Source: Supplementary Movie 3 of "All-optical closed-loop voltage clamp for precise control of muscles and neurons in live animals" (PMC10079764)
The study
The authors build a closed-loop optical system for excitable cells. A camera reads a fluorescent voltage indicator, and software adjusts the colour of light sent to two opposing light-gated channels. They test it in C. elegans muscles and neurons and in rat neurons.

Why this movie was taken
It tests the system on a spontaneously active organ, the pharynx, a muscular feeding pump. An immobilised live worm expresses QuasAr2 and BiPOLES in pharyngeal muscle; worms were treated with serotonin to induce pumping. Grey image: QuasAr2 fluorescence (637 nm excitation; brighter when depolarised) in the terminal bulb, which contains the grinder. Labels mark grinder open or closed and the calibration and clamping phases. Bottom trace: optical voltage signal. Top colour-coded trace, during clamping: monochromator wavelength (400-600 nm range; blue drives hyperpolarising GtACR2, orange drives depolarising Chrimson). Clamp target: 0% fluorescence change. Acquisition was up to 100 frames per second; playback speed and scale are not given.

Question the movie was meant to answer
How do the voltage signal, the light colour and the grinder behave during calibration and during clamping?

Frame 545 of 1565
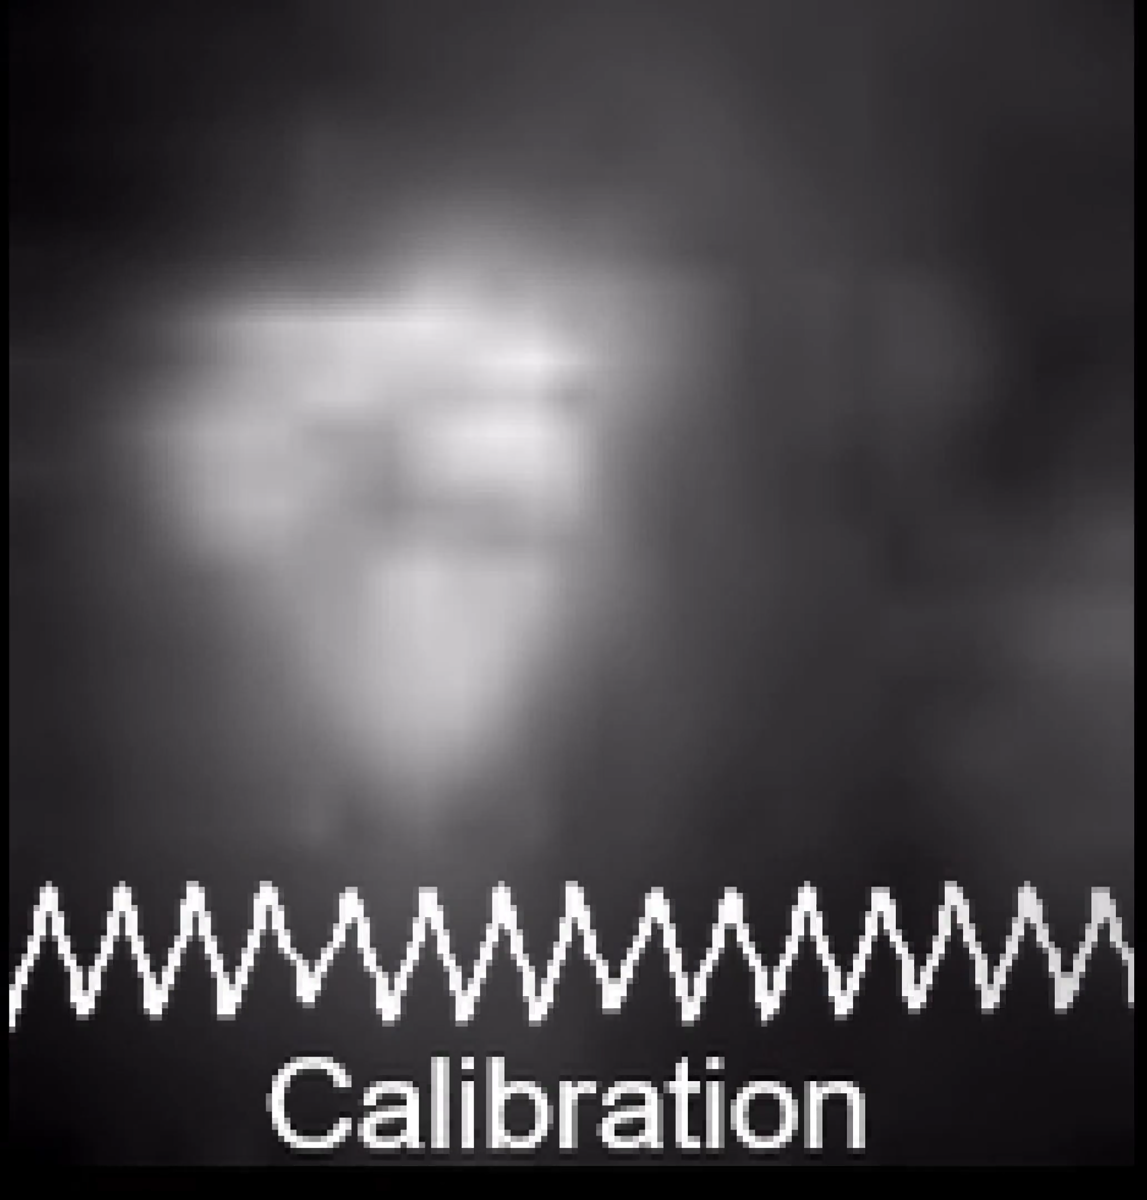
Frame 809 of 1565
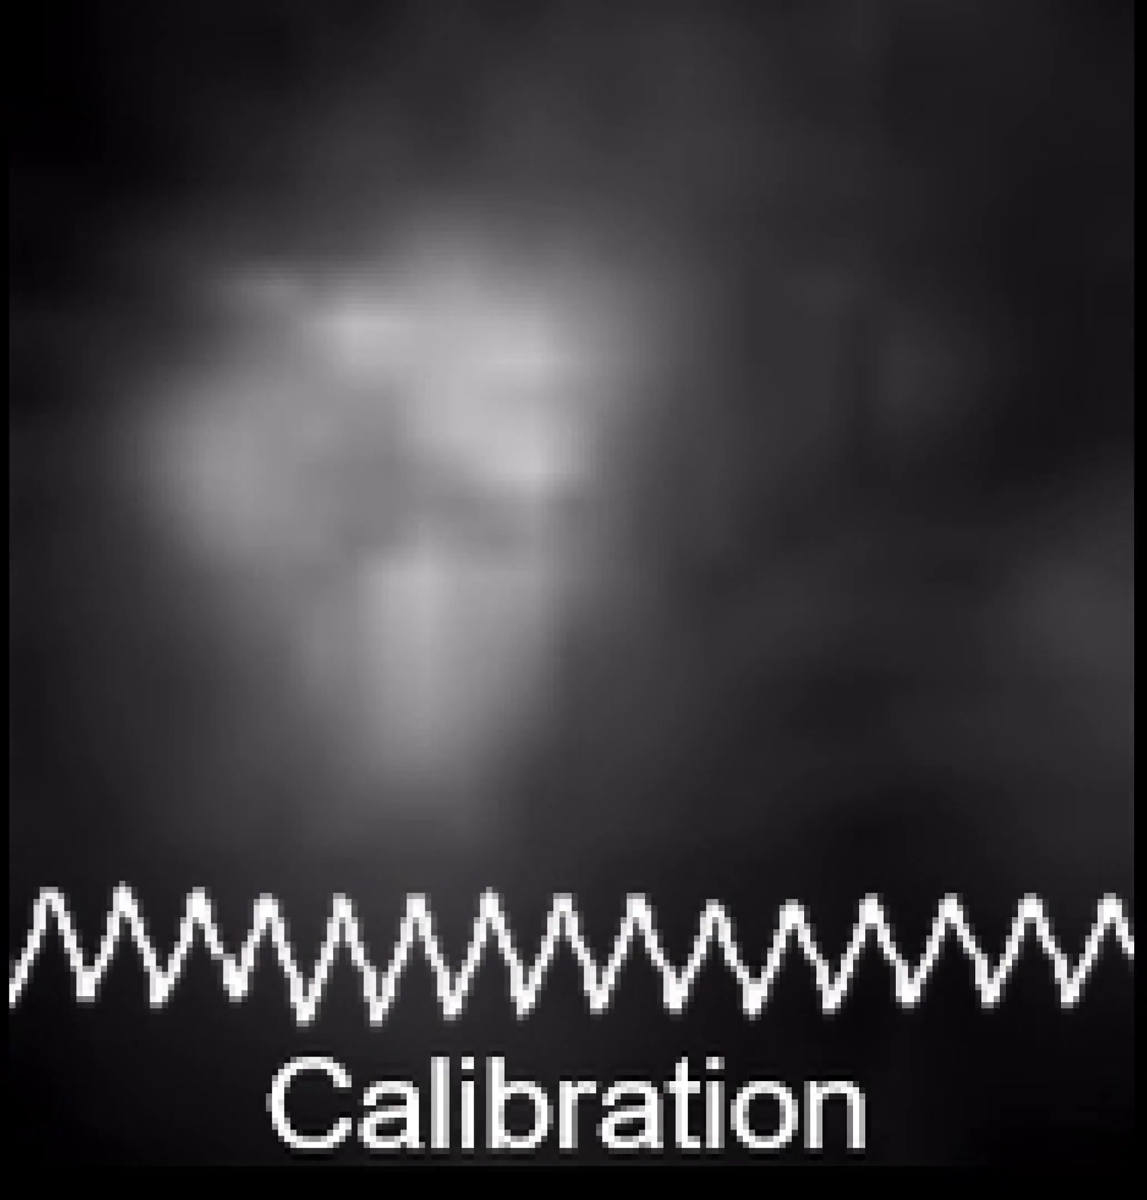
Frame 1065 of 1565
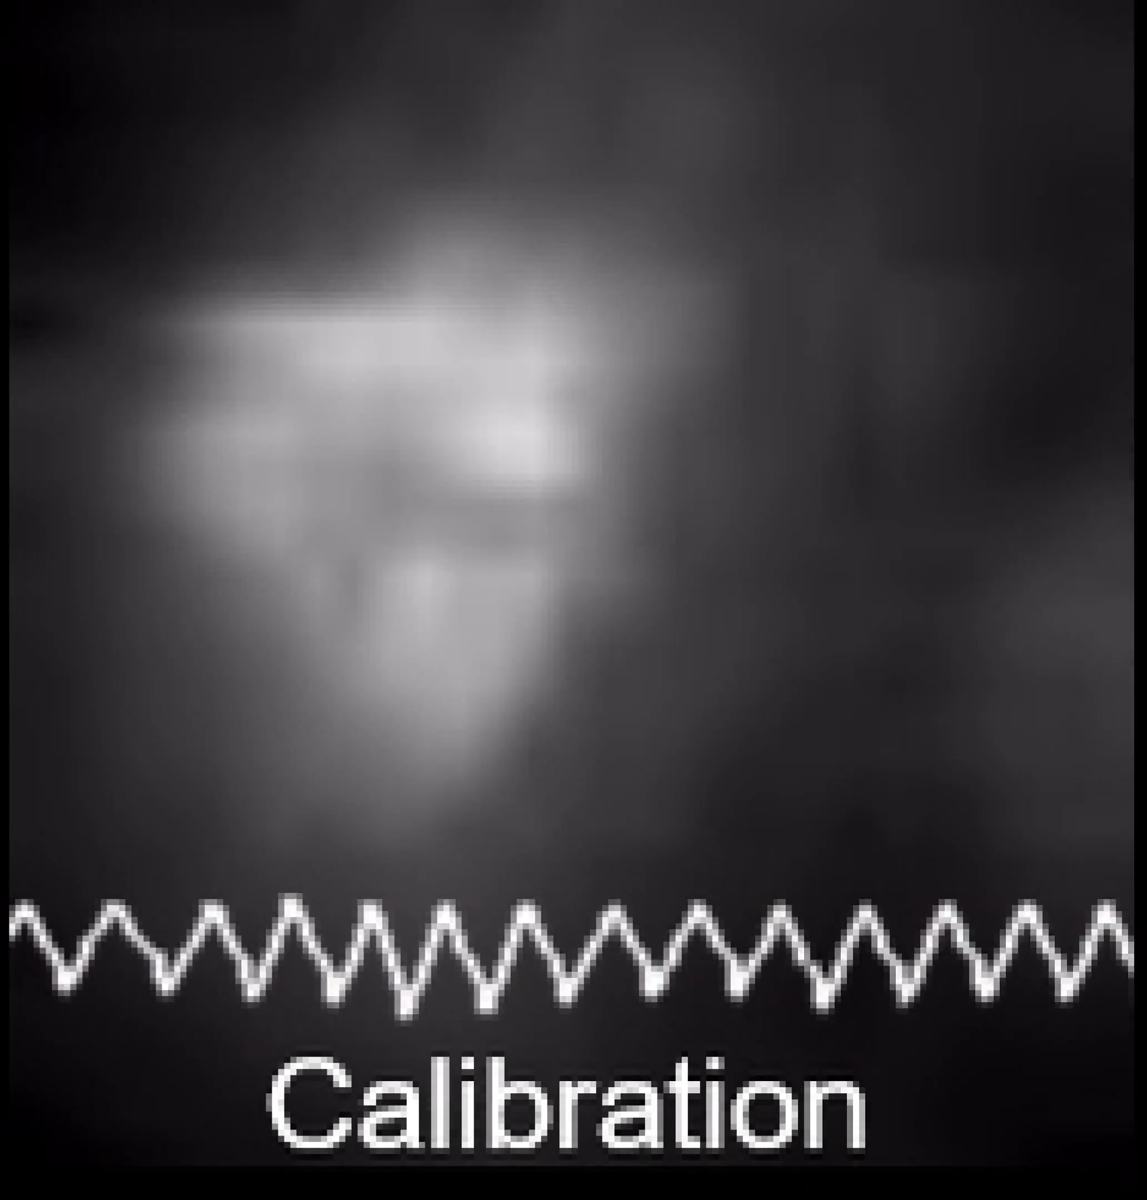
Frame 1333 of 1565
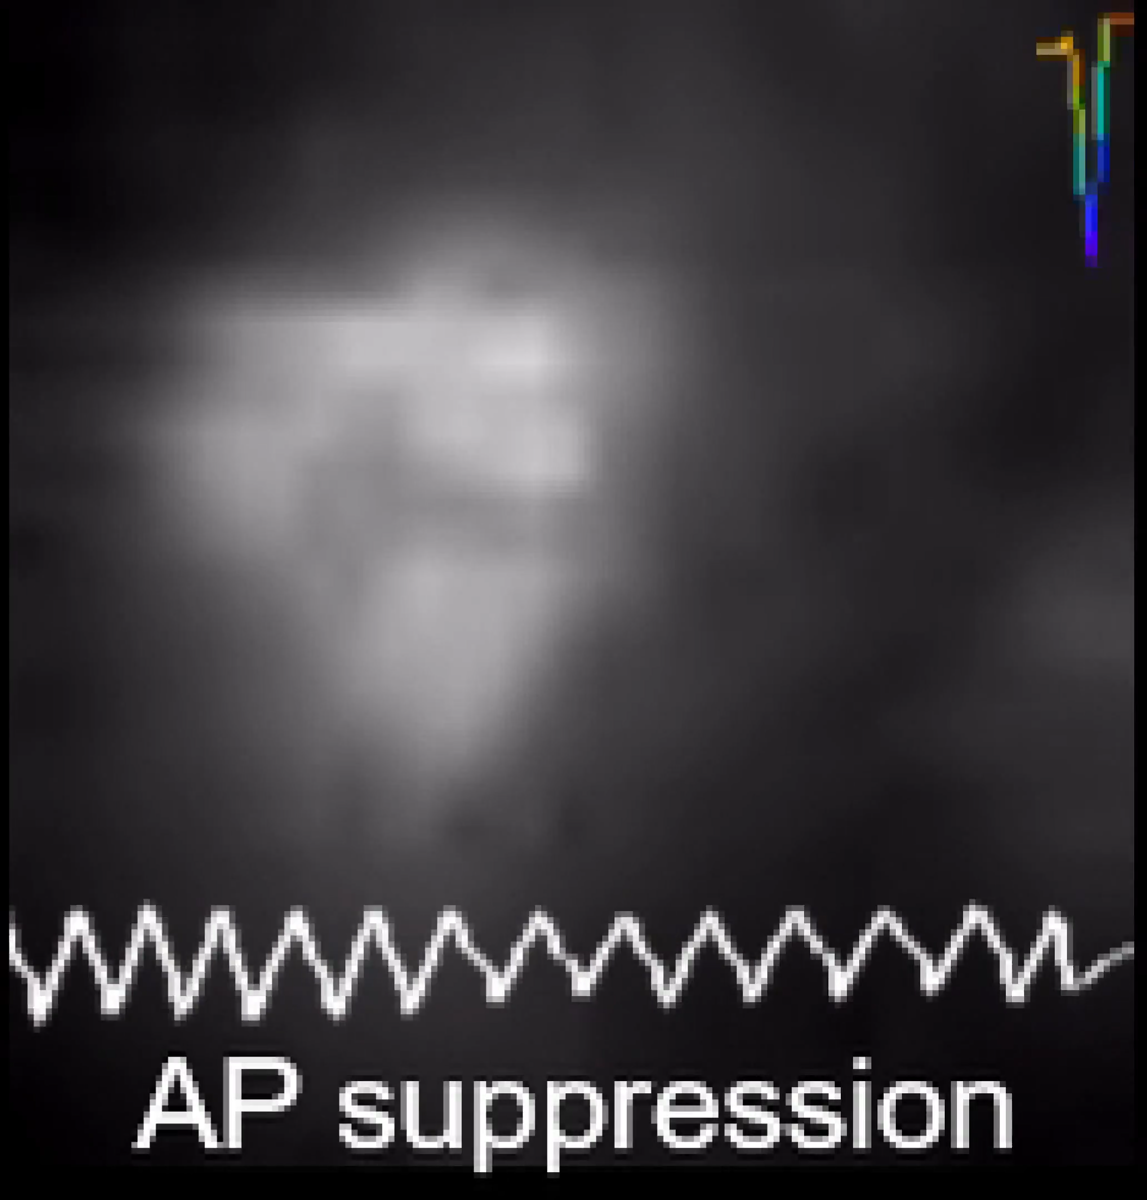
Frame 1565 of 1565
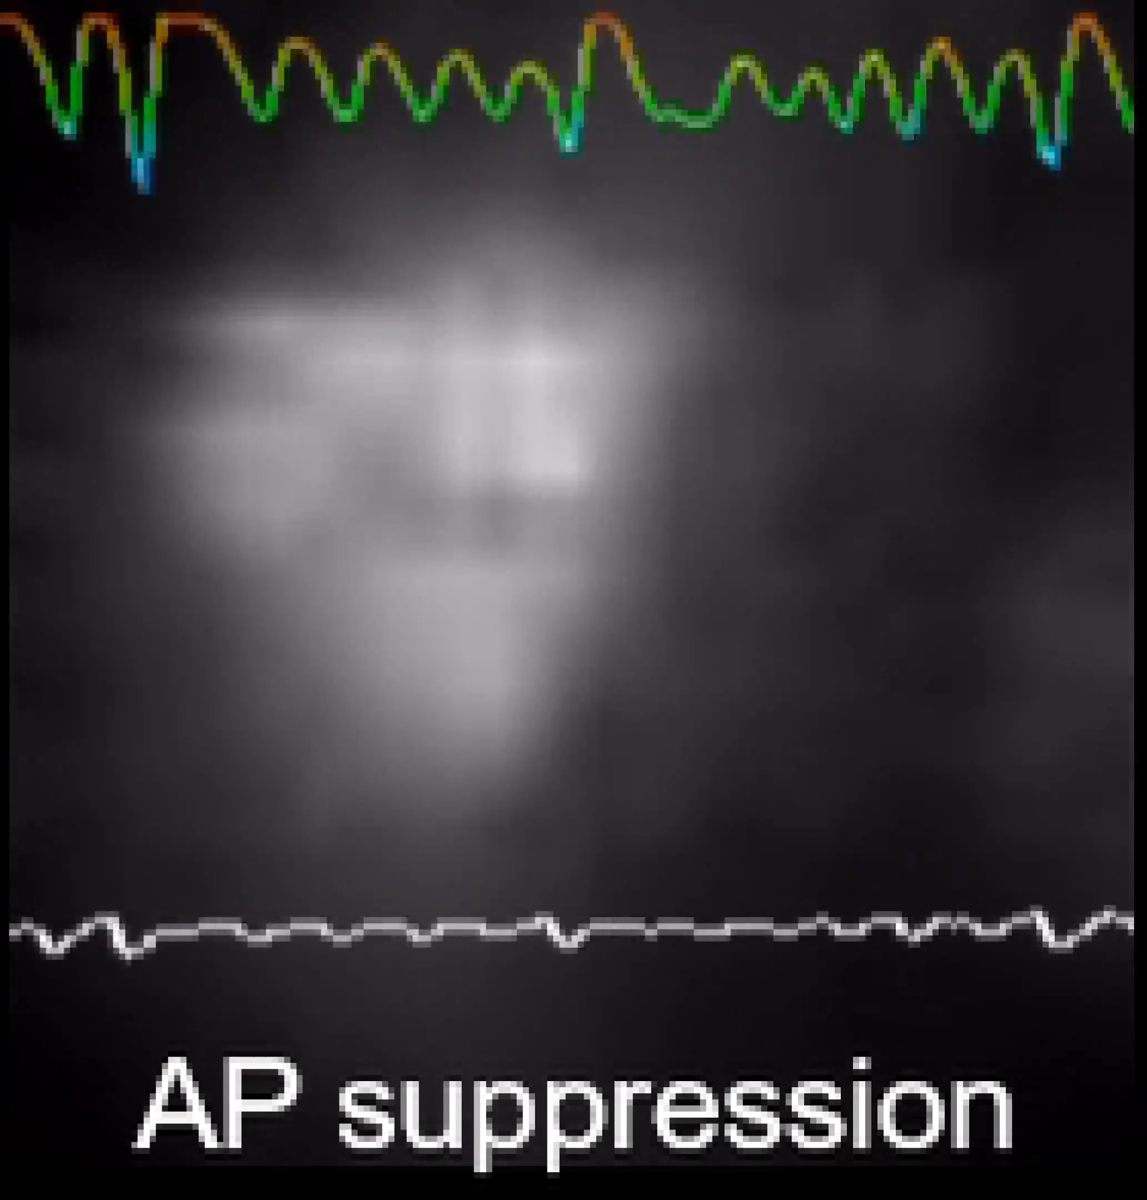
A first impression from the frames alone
Clamped bulb stays bright, yet the grinder looks closed. Seen: under clamp the trace settles in the upper part of the last calibration swings. The lobes keep the arrangement labelled grinder closed, with no open excursion. Established: sustained depolarisation of pharyngeal muscle should contract it and open the lumen and grinder. Inference: either the muscle is held partly depolarised without contracting, for example with calcium channels inactivated, or much of the signal follows bulb geometry or focus, with closed being the brighter shape. The two readings mean very different membrane states during the 'clamp'.

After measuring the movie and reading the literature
Clamped feeding muscle stays bright but relaxed
In one worm, when light feedback stops the feeding pump, the muscle's voltage glow stays in the upper part of its former range while the grinder stays shut; this is less odd than it looks, because each grinder opening follows the glow's peak by about a third of a beat and the feedback target is not a measured resting level.

The terminal bulb contracts to open its grinder and relaxes to close it. The first reader saw that, when the optical clamp stops pumping, the bulb stays bright, which should mean depolarised, yet looks closed. Both facts hold in this one animal. Clamped brightness is about 70% up the last calibration swings and 4% above their mean. After frame 1291 the shape is closed in all 91 decoded frames.

What was not tested comes first: there is no electrode, calcium signal or voltage-insensitive marker, so the true membrane voltage is unknown. Two measurements also complicate the picture. Openings were already shrinking before the clamp, and bulb shape predicts 40% of brightness variance in later beats, so a motion contribution is likely.

The puzzle assumes that closed is the bright state. It is not a fixed pairing. In 67 of 68 calibration beats the widest opening follows peak brightness by 0.1-0.5 beat, median 0.32, and in 67 of 68 it precedes the brightness minimum; random shifts give 37% in that window. Equally bright frames can be open or closed. A delay between excitation and contraction would produce this, although the movie cannot prove the cause. The paper plots the same order in Supplementary Fig. 10E, and earlier work places maximal grinder displacement late in the contraction.

Geometry alone does not explain the signal. At the single clamp onset brightness varies by 20%, whereas shape predicts a 7% range, and shape predicts no raised level under clamp. A uniform focus shift is not excluded.

Why is the held level high? In the one clear calibration pause the closed bulb is already about 60% up the swing. The 0% reference is the mean of the first 50 bleach-corrected frames, which would average over beats if the worm was pumping. Poor bleach fits may add to this: Supplementary Fig. 6A shows pharynx outliers with very low fit quality. The level also varies between animals, since the raw trace in Fig. 6B is held low in its swing. I infer a hold near, perhaps modestly above, the level between beats. Strong depolarisation with inactivated calcium channels is not needed, but is not ruled out.

One display fault should be known to viewers: the drawn trace lags the image by 30-33 frames, over two beats, so pumping stops in the image near frame 1290, before the drawn clamp begins.

The other two movies contain no pumping, so repetition is untested. The paper reports the pump suppression and plots the timing; what remains is a caution that optical 0% need not be rest. Interest is low.

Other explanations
A. Geometry or focus contributes to brightness. A contribution is likely; being the main source about 15%. For: four shape components fitted on early beats predict 40% of brightness variance in later beats, although any two periodic signals in quadrature can do this; the whole field dims with the bulb (bulb ratio 1.25, field 1.30), which a uniform focus change could also give; troughs go below the pause level. Against: at the one clamp onset brightness varies by 20% while the shape model predicts a 7% range; frames 1291-1309 (+20%) and 1309-1315 (-11%) have shape correlations 0.989 and 0.994, versus 0.918-0.977 for five hand-picked calibration pairs. That model predicts no raised level under clamp (0.997 against 1.042 measured). The single open-closed score explains 18% of brightness variance.
B. Strong sustained depolarisation without contraction, such as inactivated calcium channels: about 10%. For: upper-swing level, early red-limit light. Against: level is below AP peaks and not far above the pause level; 14 small dips under clamp show activity continues, though these may be controller oscillation rather than spikes.
C. Bleach-fit error sets the held level: plausible contributor, about 35%, not exclusive. For: Supplementary Fig. 6A shows pharynx fits with outliers near 0 and about 0.35 in R2, though the text says at least above 0.8; the methods attribute lower R2 to APs in calibration.
D. Waning pumping rather than clamp closed the grinder: about 10%. For: the shrinking openings above. Against: brightness beats continued until onset, then stopped at once; Fig. 6G shows pump suppression in n = 7.

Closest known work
PMC10079764 (source, opened): nearest. Same experiment; reports pump suppression and plots opening after the peak (Supplementary Fig. 10E, one example). Left over: the lag counted over 68 beats in this movie, the held level relative to the pause, and the overlay delay; none is a new biological finding.
PMC4585839 (opened, passages): maximal grinder displacement marks the end of the contraction period. Same: opening is late. Differs: EPG and bright-field, no clamp.
PMC4791602 (opened, passages): contraction opens, relaxation closes the lumen; tonic muscle depolarisation can drive rapid pumping, which tells against a simple tonic-depolarisation block. Differs: no feedback or voltage imaging.
PMC12002347 (opened, passages): model, plateau open and rest closed. Differs: no clamp.
PMC8901740 (search abstract only): ratiometric voltage indicator against motion artefact.

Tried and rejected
Trace and image in the same frame as simultaneous: rejected, 30-33 frame delay. First trace extraction: contaminated by label text. Swing percentage from the stitched trace (peaks smoothed): dropped in favour of image brightness. Whole-field flux as a test against motion: dimming of dark corners makes it weak. Shape templates chosen by brightness: rechecked with unsupervised components; PC1 follows the score (r = -0.98) and correlates only -0.28 with brightness. Other movies: nothing comparable.

